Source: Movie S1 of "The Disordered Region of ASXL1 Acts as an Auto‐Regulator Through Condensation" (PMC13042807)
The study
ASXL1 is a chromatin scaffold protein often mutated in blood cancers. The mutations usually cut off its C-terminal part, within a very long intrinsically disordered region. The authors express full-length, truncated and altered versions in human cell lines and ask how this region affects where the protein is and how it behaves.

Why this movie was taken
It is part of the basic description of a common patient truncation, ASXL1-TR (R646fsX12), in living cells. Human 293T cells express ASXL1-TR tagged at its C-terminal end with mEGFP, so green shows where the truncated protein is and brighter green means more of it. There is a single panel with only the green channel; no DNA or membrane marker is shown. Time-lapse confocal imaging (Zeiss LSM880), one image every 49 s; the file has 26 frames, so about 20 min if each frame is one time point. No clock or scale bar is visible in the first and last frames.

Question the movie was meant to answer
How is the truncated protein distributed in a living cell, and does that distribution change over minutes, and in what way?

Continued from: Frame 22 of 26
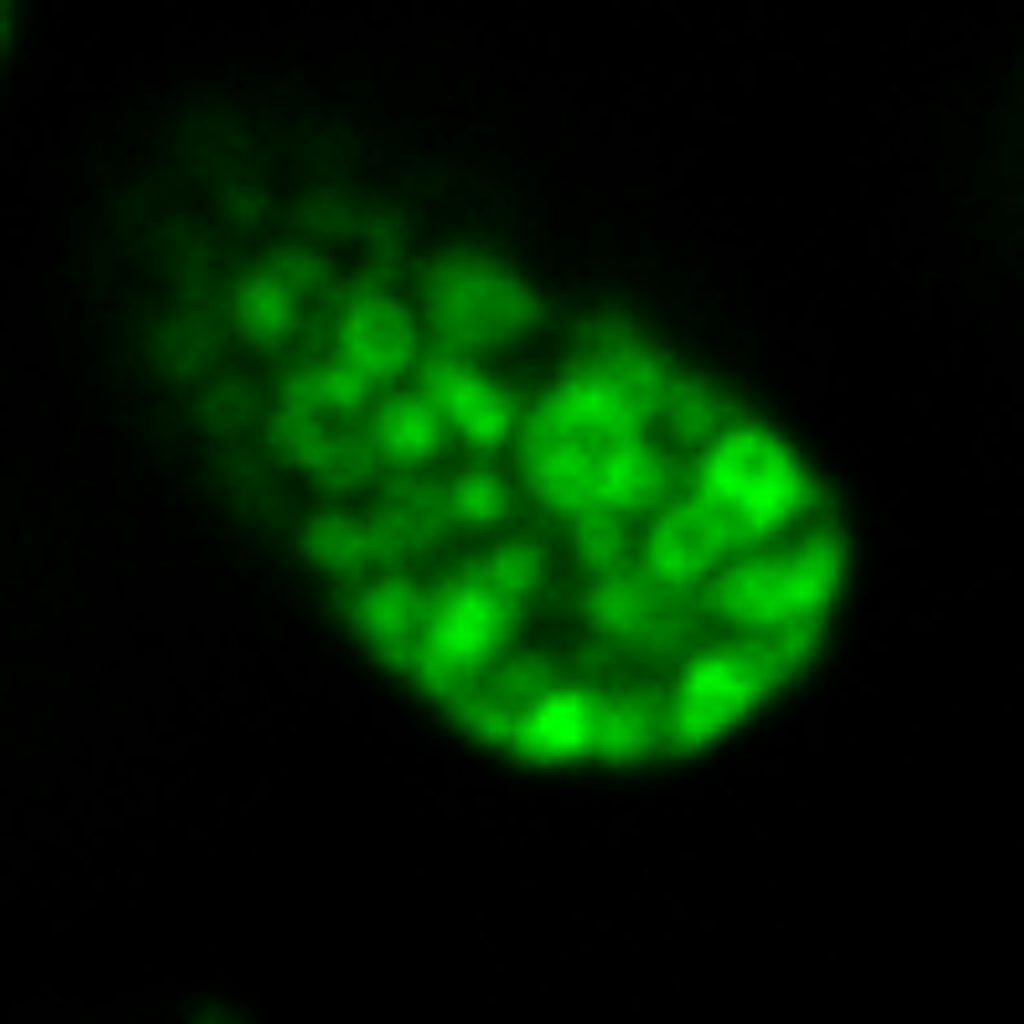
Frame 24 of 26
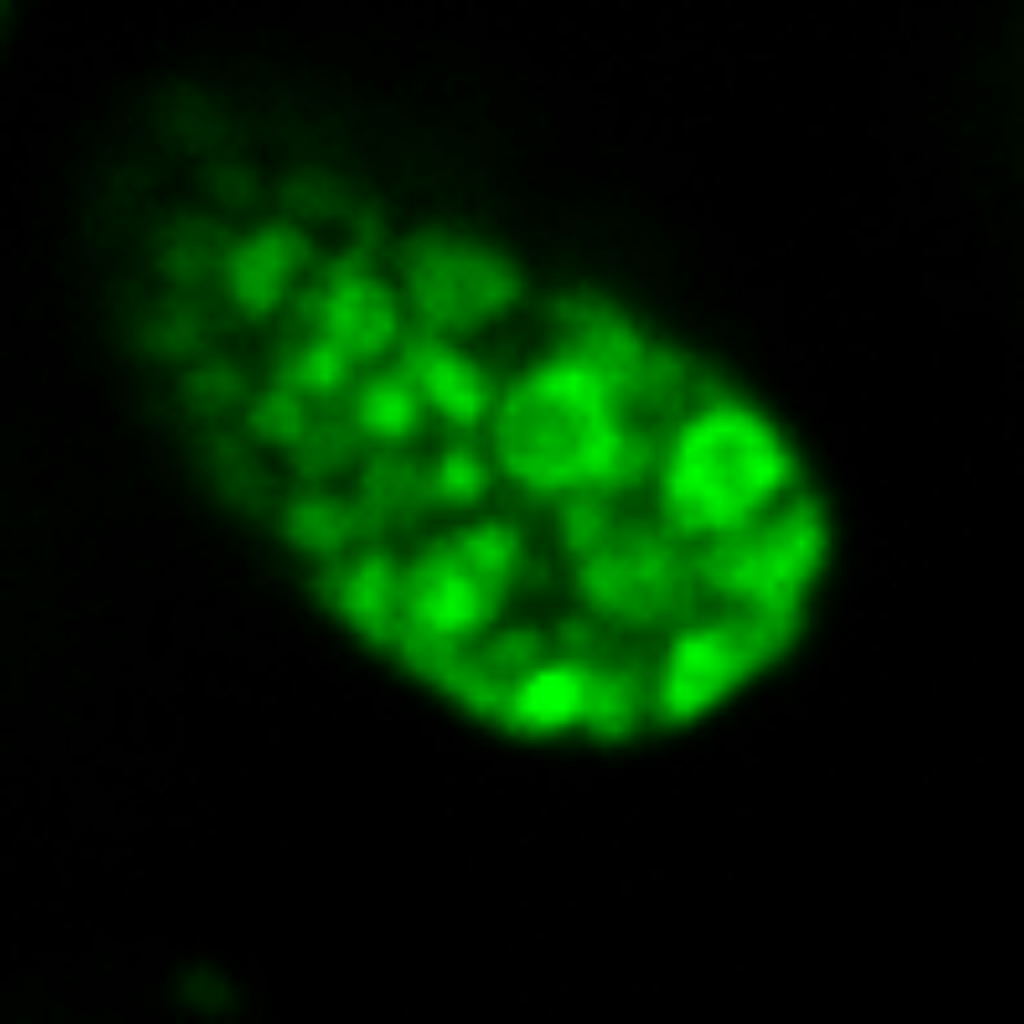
Two ASXL1-TR bodies now complete a fusion, the clearest liquid-like event so far. After the neck thickened over about 100 s, the bright edge body and its hollow neighbour become one larger body within the next 49 s interval. The merged body matches the bridged pair to within about 5% in section area and in summed ASXL1-TR signal, so the material was joined, and the partner sliding out of focus would not readily explain it. The two cores give way to one elongated core inside a continuous rim. The merged body at first tapers toward where the partner lay, then rounds further over the next interval as its core becomes less distinct. Surface tension probably drives this, with both ASXL1-TR and the excluded material joining.

Next to the vacated site, the smaller body left by the uneven shell broadens into a wide, dim, mottled disc where the largest shell once stood. ASXL1-TR may be spreading there, or part of a body may be re-entering the plane. The central body also regains a smooth round shell with a broad dim core and a rim thicker on one side. Its lobed stage was therefore not destruction, though the compartment as a whole brightens too, so focus may account for part of the recovery. At the dim end, a lobed ring loses its dark gap and leaves separate spots, so coalescence is not uniform.

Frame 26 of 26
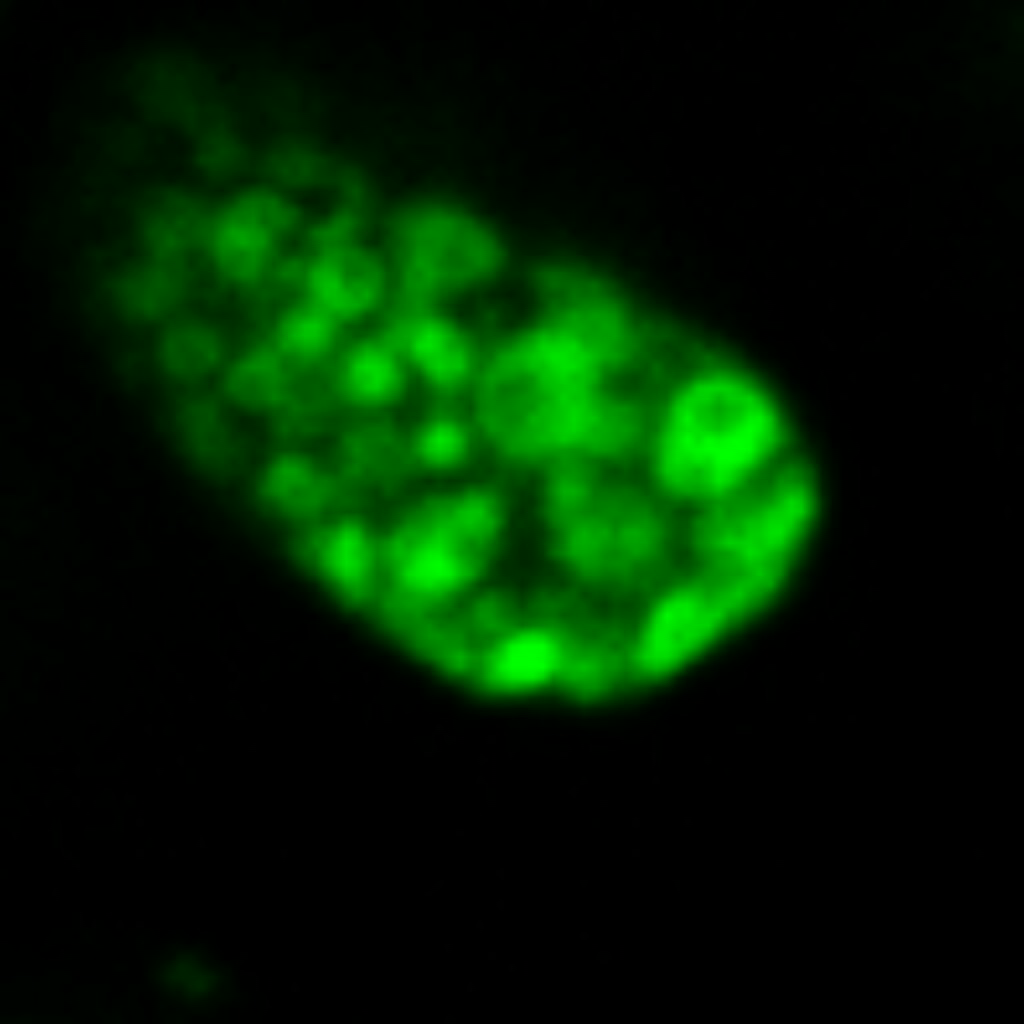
After fusing, the merged ASXL1-TR body sorts its contents again rather than mixing evenly. Its indistinct core sharpens within one interval into a round, off-centre pocket, then shrinks toward the nearby edge while ASXL1-TR thickens on the opposite side. This fits a mobile interior that still demixes from excluded material. The outline remains tapered, so the rounding I described earlier is incomplete, and relaxation is slow or resisted.

The central shell loses its even rim again: ASXL1-TR gathers on one side and becomes continuous with material toward the edge, leaving a dim remnant opposite. The compartment's section and the broad end's brightness hold steady this time, so real redistribution is more likely than focus drift. The pinched body refills its neck, so that split never completed, and the wide dim disc persists beside it. Small rings sharpen at the dim end, where focus probably contributes.

Over about 20 minutes, ASXL1-TR stays concentrated in bodies that largely keep their neighbourhoods while their shapes and interiors remodel. They look viscous and liquid-like, but molecular exchange, and whether truncation causes this behaviour, cannot be judged from this movie.

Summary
ASXL1-TR concentrates into many bodies inside one oval compartment, almost certainly the nucleus, and these behave like viscous, liquid-like condensates. At the start, several large bodies are hollow shells with dim but not empty cores, so ASXL1-TR probably demixes from other, unlabelled material. By about 4 min, a lobed body at the broad end has rounded into a shell while the largest shell has faded to a mottled disc. At the dim end, two bodies join at about 3 min and round into one by about 6 min before fading. From 5 to 14 min, shells fill, reopen, taper or give way to smaller bodies. The central shell stays hollow until about 14 min, becomes lobed by 15 to 16 min, re-forms a shell by 19 min and turns lopsided by 20 min. The clearest fusion runs from about 16 to 18 min: a neck thickens between two bodies, which become one larger body that again holds a single off-centre core. Most bodies keep their neighbourhood throughout, so the pattern is locally fluid but globally constrained. The plane drifts or tilts: the compartment's section shrinks by about 15% up to 15 to 16 min and partly recovers, and rim contrast tends to follow it, so focus probably explains some of the fading, filling and recovery.

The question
Largely answered. The distribution is clear: ASXL1-TR is strongly enriched in rings, solid spheres and irregular edge bodies, with weaker signal between them (frame 1). It changes within minutes, mainly through shape change, filling and reopening of cores, and occasional joining, rather than dispersal or long-range travel (frames 1, 6, 18 and 26). Frames 20 to 24 best support fusion: the bridged pair (frame 22) and the merged body (frame 23) match within about 5% in area and total signal. Frames 5 to 8 show a second, fainter fusion. Fission is weaker: one shell gave way to two small bodies (frames 15 to 16), possibly by leaving the plane, and one body pinched without separating (frame 20). The companion bleaching movie of the same protein, in another cell, adds exchange: part of a shell regained half its lost signal in about 10 s and about 90% in about a minute, some of it by mixing within the shell. One cell, without a DNA marker or full-length control, cannot show nuclear location directly or an effect of the truncation, though in other work such truncations were nuclear in human cells (PMC4557297, PMC8225741).

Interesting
1. Hollow bodies fill and reopen, and small pockets join into one off-centre core. The core may be a second phase containing RNA, chromatin, partner proteins or chaperones; RNA-free TDP-43 forms condensates with Hsp70 in the core (PMC12688062). I am fairly confident of the hollowing, but not of its contents. Stain for RNA, DNA, BAP1 and Hsp70 in three-dimensional stacks, and bleach rim and core separately.

2. Bright, mostly solid, flattened bodies persist along the compartment edge while interior shells remodel. ASXL1-TR may wet the nuclear lamina or peripheral heterochromatin, or simply be squeezed there. Moderate confidence. Co-image lamin and DNA, and repeat after lamin depletion.

3. Molecules move within seconds, yet crowded bodies rarely fuse lastingly and the merged body stays tapered. Fast recovery argues against a gel, so chromatin may cage the bodies; overexpression could also cause the crowding. Moderate confidence. Measure fusion in fast volumetric imaging, compare endogenous-level and full-length ASXL1, and perturb chromatin. A deacetylase inhibitor need not free the bodies: it slowed coarsening of engineered nuclear condensates elsewhere (PMC12254321).

